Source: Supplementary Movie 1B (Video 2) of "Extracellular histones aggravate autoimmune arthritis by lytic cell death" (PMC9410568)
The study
The authors ask what histones outside cells do in autoimmune arthritis, using patient joint fluid, a mouse arthritis model, and cultured human synoviocytes (MH7A) and macrophages (THP-1).

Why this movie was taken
It follows live THP-1 cells (a human monocytic line, differentiated into adherent macrophages with PMA) after adding 100 µg/mL histones in serum-free medium. Blue is Hoechst, a DNA stain loaded beforehand. Green is SYTOX Green, a DNA dye that cannot cross an intact plasma membrane, so it marks cells with damaged membranes. The grey background appears to be transmitted light. Single panel, fluorescence microscope. The supplement says one image every 3 min for 1.5 h, but the file has 91 frames, so the time per frame is unsure (1.5 h would fit about 1 min). No clock or scale bar is visible; no untreated control is shown.

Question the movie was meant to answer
Does histone treatment affect the membrane integrity and appearance of these cells over time, and if so, how?

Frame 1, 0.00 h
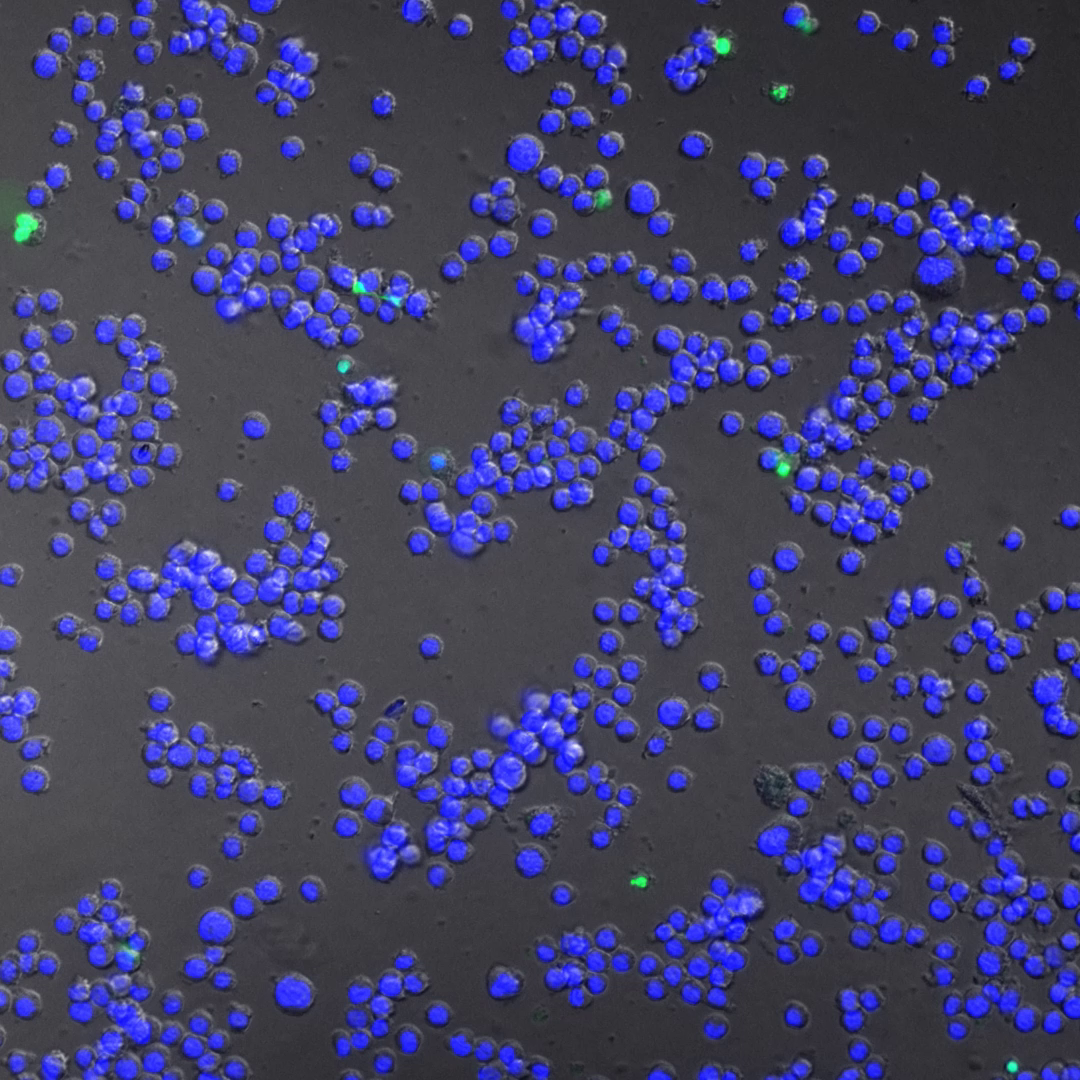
These are THP-1 monocytic cells that PMA has pushed toward an adherent, macrophage-like state. Most remain rounded and gathered in clusters, some piled on one another, and many have short, rough surface projections, probably ruffles or microvilli. A few much larger cells carry large nuclei, possibly polyploid cells that stopped dividing.

Each cell depends on its plasma membrane to hold ion gradients, above all low internal calcium, and to keep large or charged molecules out. Histones normally package DNA inside the nucleus, but dying cells and neutrophil traps can release them. Other work shows that these strongly basic proteins bind anionic membrane surfaces, can permeabilise them and admit calcium, and also signal through Toll-like receptors. Serum proteins can blunt this, so serum-free medium leaves the cells more exposed.

The dyes test the barrier: Hoechst labels DNA in intact cells, whereas SYTOX Green reaches DNA only after the membrane fails. At this first time point the barrier holds in nearly all of several hundred cells, whose nuclei show Hoechst alone within a distinct cell outline. About a dozen SYTOX-positive cells or fragments are scattered about, probably background death from culture or handling, though without an untreated control very early histone damage cannot be excluded.

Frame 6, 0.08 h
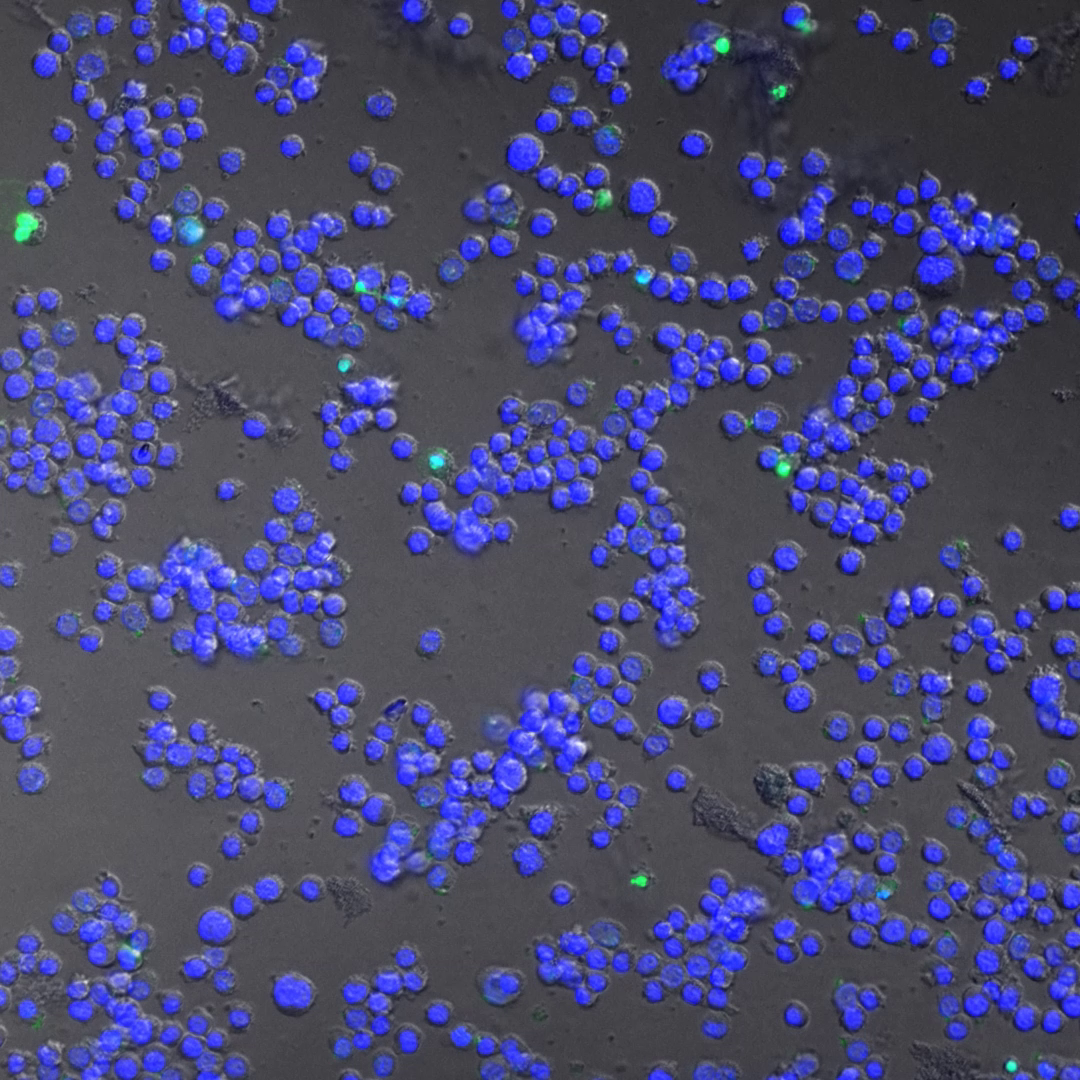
Histones, or damage that follows their binding, are probably beginning to breach the membrane barrier in a growing minority of cells. Around a hundred of some 650 nuclei scattered through the clusters turn paler and mottled in Hoechst over these five frames, and many of these cells gain faint SYTOX, often as specks or patches at the edge rather than a filled nucleus. Only a few go further: cells that were already weakly stained, including one in a chain, brighten strongly, and a compact nucleus at the edge of a cluster lights up anew. Intact-looking neighbours sit beside affected cells, so failure is asynchronous, perhaps reflecting local histone dose or membrane repair capacity.

The pale nuclei also swell. Isolated ones gain about half in projected area while their total Hoechst signal hardly changes, so the paling is mostly the same DNA spread more thinly. That fits chromatin loosening as ions and water enter better than SYTOX displacing Hoechst. The edge signal could be early leakage, or DNA bound to histones on the surface.

More granular clumps join those already on the bare substrate and stay there, probably histone aggregates settling. Most cells still exclude SYTOX and hold their places, so permeabilisation has not yet caused visible mass detachment.

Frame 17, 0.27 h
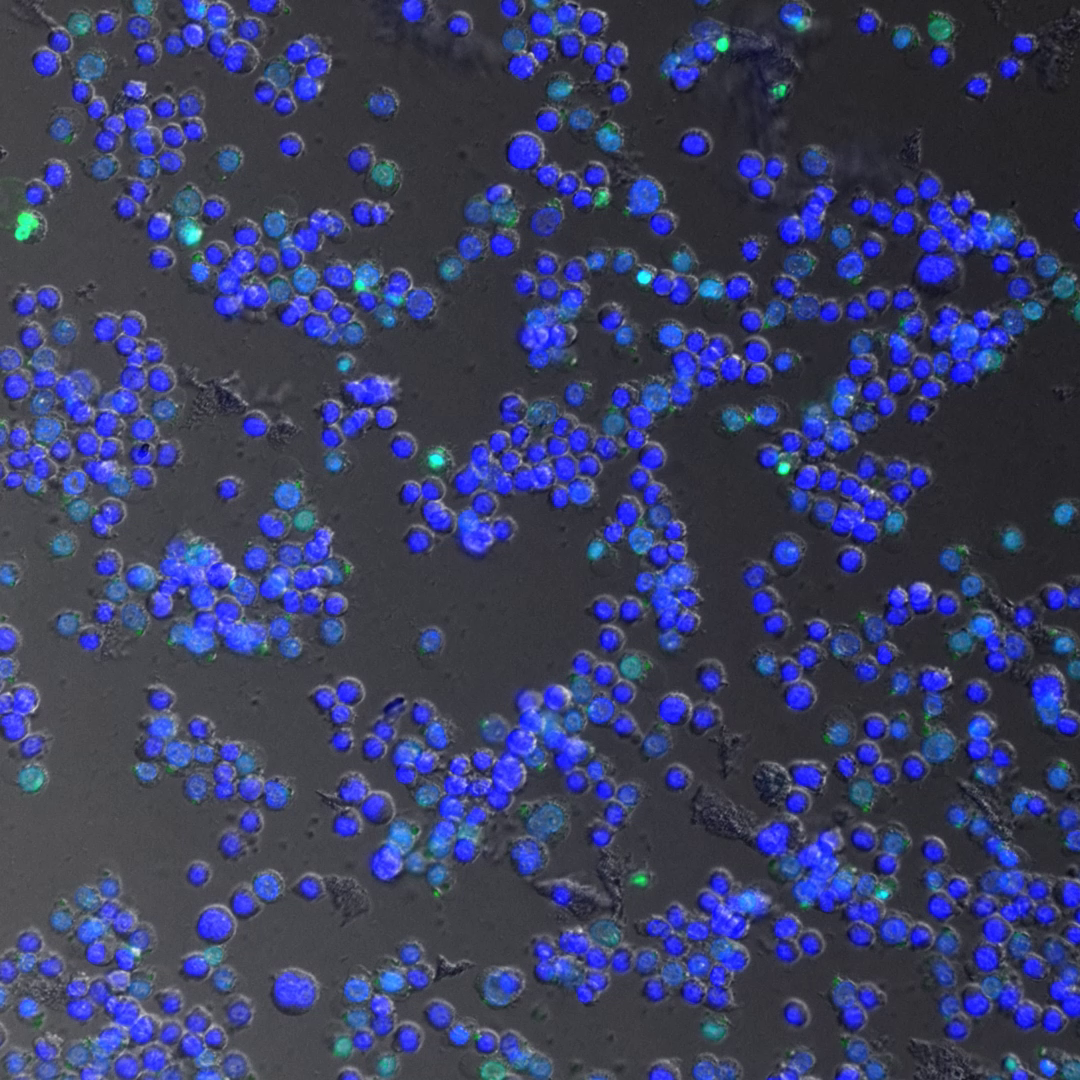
Membrane failure is spreading fast through the THP-1 population: close to a third of the cells, about 200, now admit SYTOX, most of them new since 0.08 h. In many, staining has moved from specks at the edge to the whole nucleus, so the dye is reaching nuclear DNA and the signal is no longer just surface-bound DNA.

The earlier nuclear change foretold this. About four in five of the nuclei that had paled by 0.08 h are now SYTOX-positive, and most isolated nuclei that fail swell some minutes before the dye fills them. Their total Hoechst holds during the swelling and falls only as SYTOX enters, so ion and water entry probably loosens the chromatin first, and SYTOX displacing or masking Hoechst may add to the paling afterwards. SYTOX then builds up over many minutes, which suggests small, lasting lesions rather than sudden rupture. Permeable isolated nuclei are about 30% larger than at the start while intact ones are almost unchanged, so this looks more lytic than classically apoptotic.

More granular clumps settle, but isolated cells away from them also fail, so soluble histones probably contribute. Most cells still exclude SYTOX, and failing cells stay in place.

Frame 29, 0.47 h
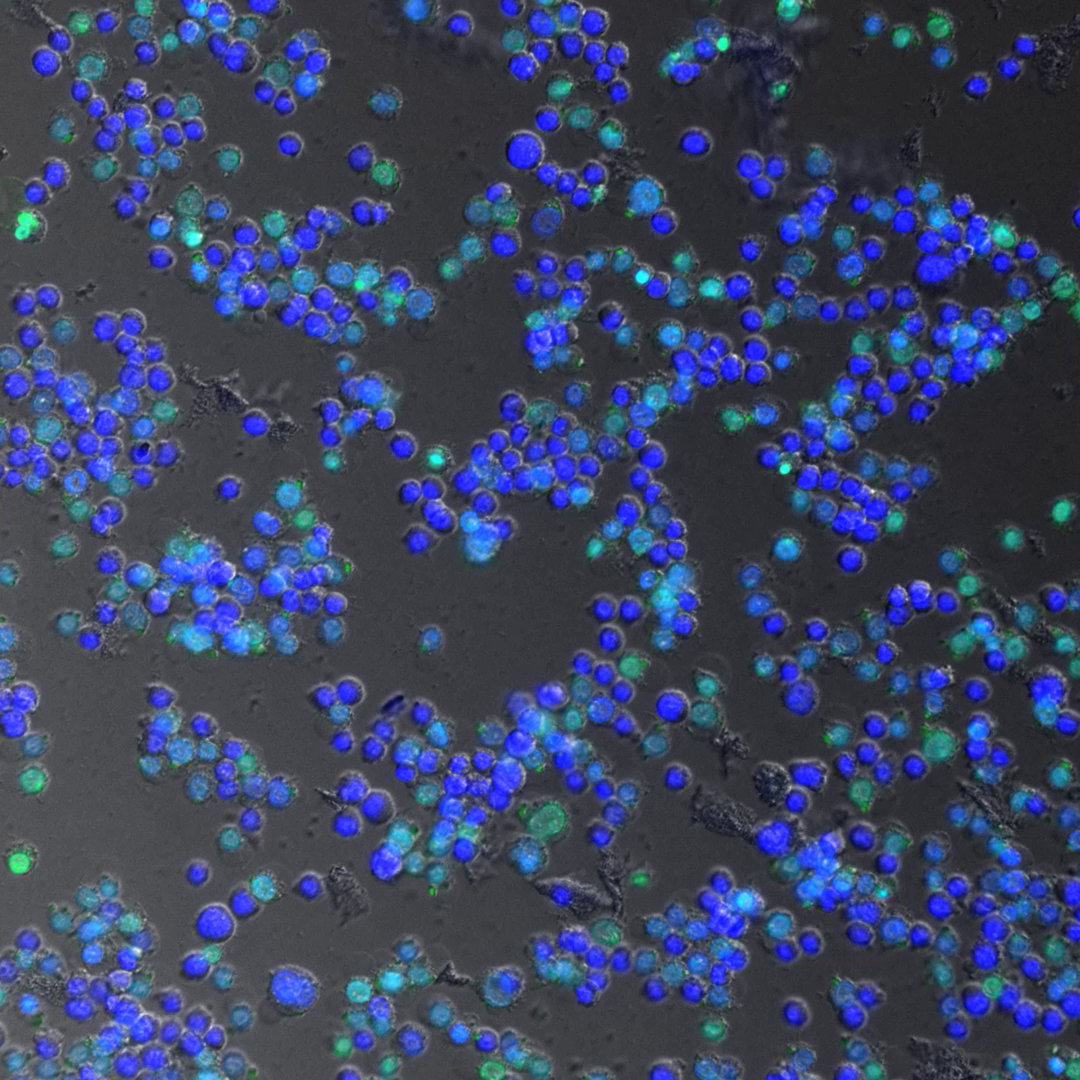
Histone-treated THP-1 cells keep losing their membrane barrier one by one, and by now about half admit SYTOX. New failures come more slowly than before, roughly 110 cells in this interval against about 180 in the last, so the most vulnerable cells have probably already gone. Cells that leaked earlier gain SYTOX relative to Hoechst instead of recovering, so repair is probably failing. One isolated cell shows the sequence well: its Hoechst-bright nucleus pales and mottles, then takes up SYTOX within a few frames, supporting gradual permeabilisation after an earlier nuclear change.

Very large cells are not exempt: one is permeable and another turns mottled, while several still look intact. A further broad, SYTOX-filled nucleus began at ordinary size, so swelling rather than extra DNA made it large. Piled clusters are affected too, so contact with neighbours gives no complete protection. Adjacent cells still differ, with no clear wave from cell to cell, which fits individual differences in exposure or repair.

Most newly permeable nuclei stay round and diffusely stained, favouring lytic injury over apoptotic fragmentation. One strongly SYTOX-positive cell settles from the medium already stained, so it did not fail in place; where it detached is unknown.

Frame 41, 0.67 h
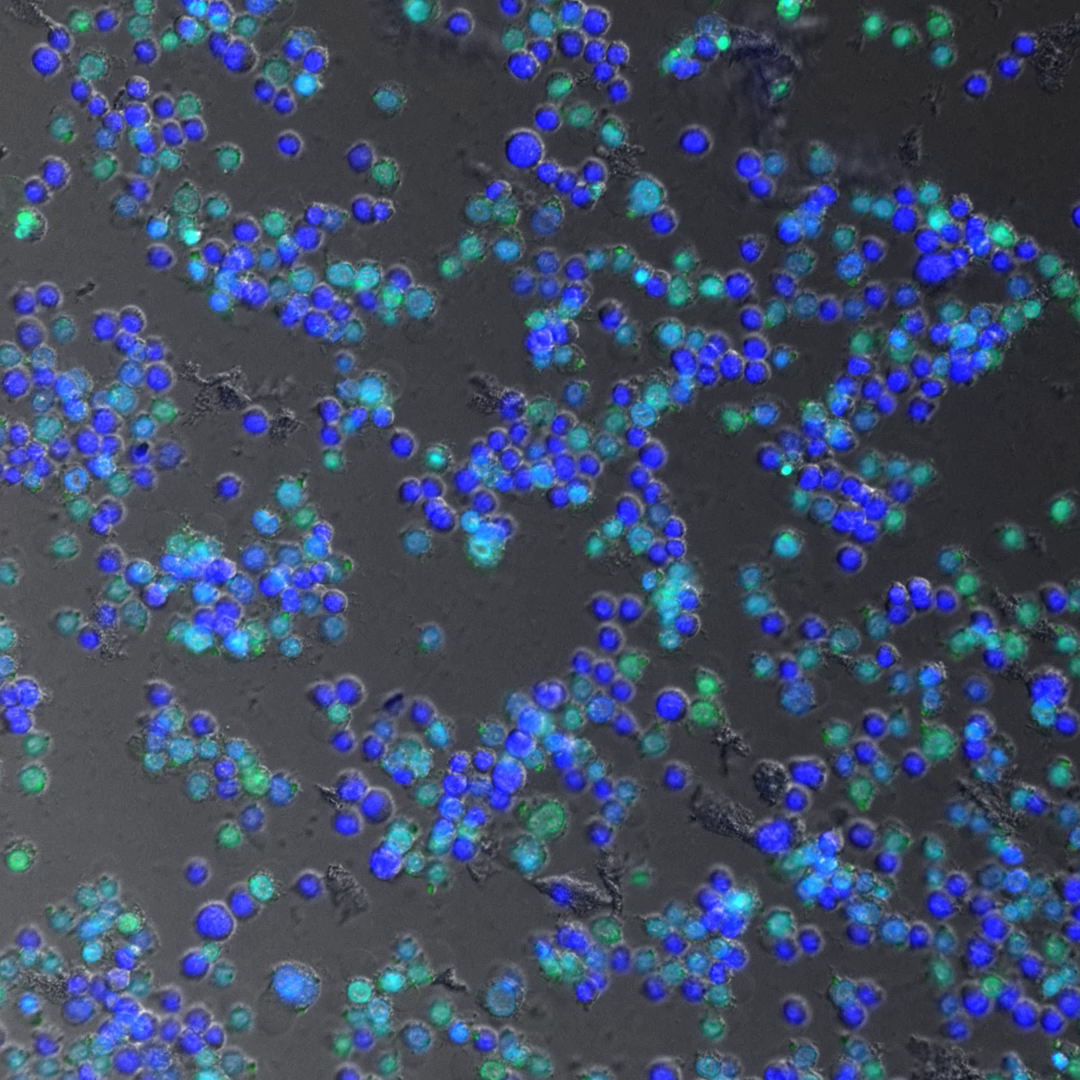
Membrane failure keeps recruiting THP-1 cells, but again more slowly: nearly 60% now have clear SYTOX uptake, up from about half, and a few more are pale and mottled without it. One cell at the edge of a cluster stays Hoechst-bright for several frames, pales by 0.57 h, then gains SYTOX by 0.67 h. Another pales and looks broader but has little SYTOX yet. This repeated order supports a nuclear change, possibly chromatin loosening after ion and water entry, before the membrane admits much dye.

A very large cell already mottled now pales further and gains some SYTOX, while others stay Hoechst-bright, so size alone does not set susceptibility. Faint rounded outlines extend beyond some permeable cells, probably ballooned membrane, which fits swelling and lytic injury.

A few of the strongest SYTOX-positive cells dim, but this need not mean repair: DNA loss, bleaching or focus could explain it. Most permeable cells stay in place and remain stained. Intact neighbours persist even as further aggregates settle, keeping the response asynchronous.

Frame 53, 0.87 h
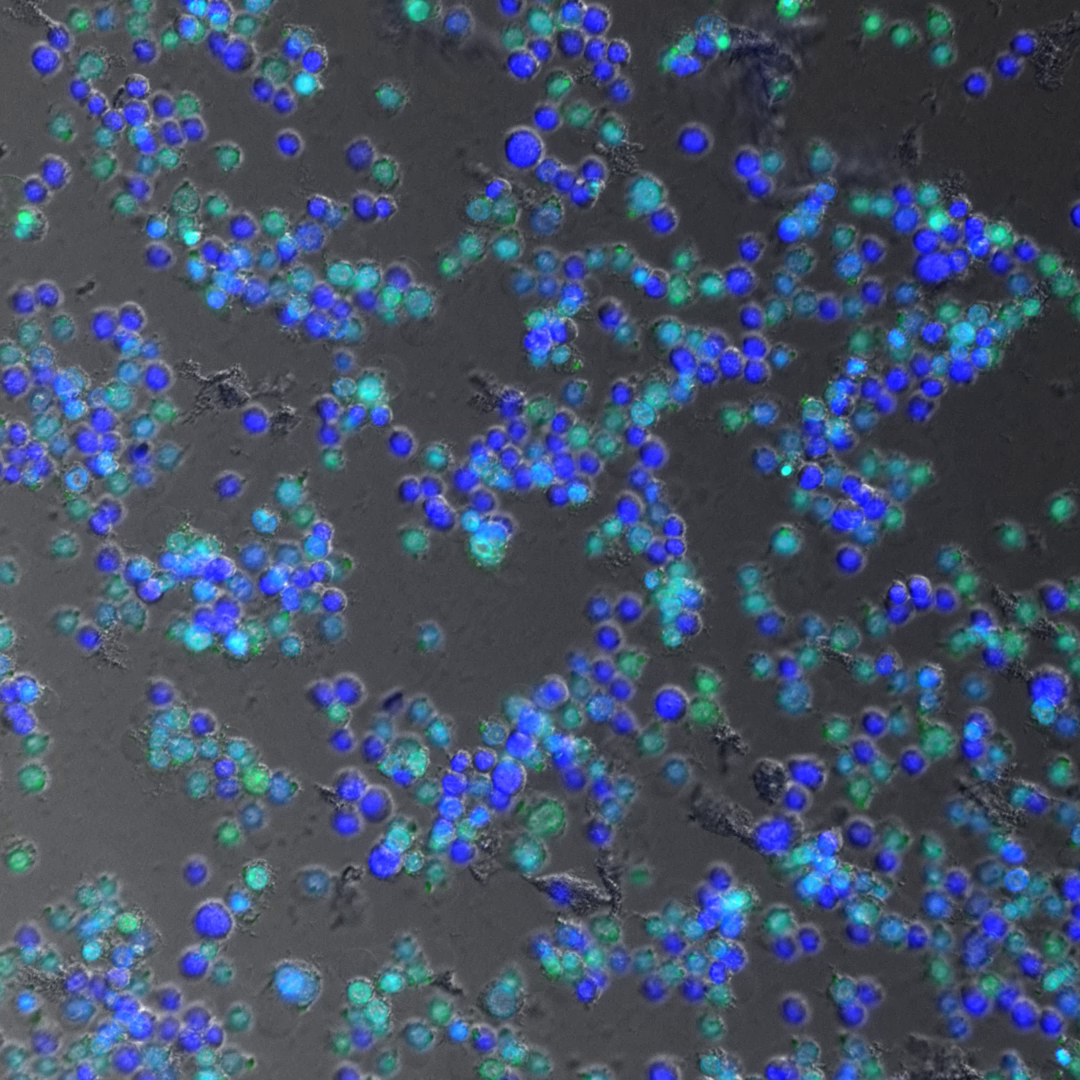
Histone-exposed THP-1 cells are still losing their membrane barrier, and about two thirds now look SYTOX-positive or pale and mottled. An isolated cell beside a settled aggregate goes from Hoechst-bright to pale and mottled with little SYTOX, repeating the nuclear change that precedes strong dye entry. A cell at a cluster margin also pales while close neighbours stay bright.

Not every nucleus follows this route: a few become small and bright in both dyes, or in Hoechst with little SYTOX, suggesting chromatin condensation. Among isolated permeable cells, only about one in ten has a nucleus clearly smaller than at the start, while most have larger ones. A minority may therefore die with more compact nuclei, but this alone does not establish apoptosis.

Several earlier permeable cells lose SYTOX brightness without regaining the strong Hoechst signal of intact cells, which argues against recovery; DNA loss, bleaching or focus may contribute. Several very large cells still exclude SYTOX. Most dead cells remain in place, so membrane failure is not producing rapid detachment.

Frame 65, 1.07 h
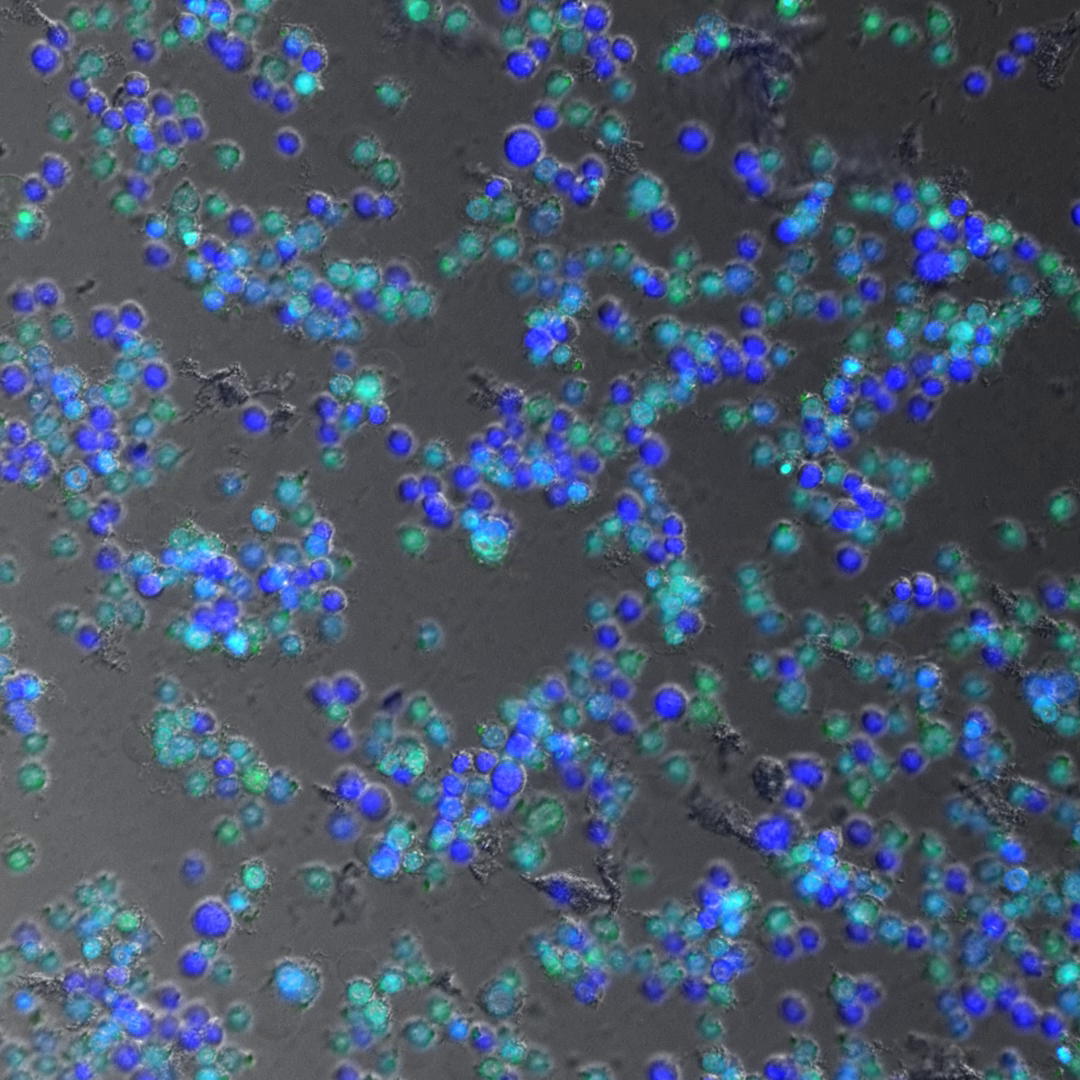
Histone-exposed THP-1 cells keep failing one at a time, and about 70% are now SYTOX-positive, with a few more only pale and mottled. The isolated cell beside a settled aggregate, pale with little SYTOX at 0.87 h, now has clear nuclear SYTOX signal. Its nucleus therefore changed minutes before the membrane admitted much dye, which fits small lesions passing ions and water first. Other isolated and cluster-edge cells newly pale or take up SYTOX.

A very large cell, or a tight pair, in a small group pales and mottles, while other very large cells remain Hoechst-bright. Size may delay failure in some, perhaps through more membrane or repair capacity, but does not prevent it.

A few nuclei instead become compact and bright in both dyes, so condensation remains a minority outcome. Faint rounded outlines beyond some permeable cells still fit membrane ballooning. Previously permeable cells do not regain intact-type staining, and most stay in place, so the damage looks lasting without mass detachment.

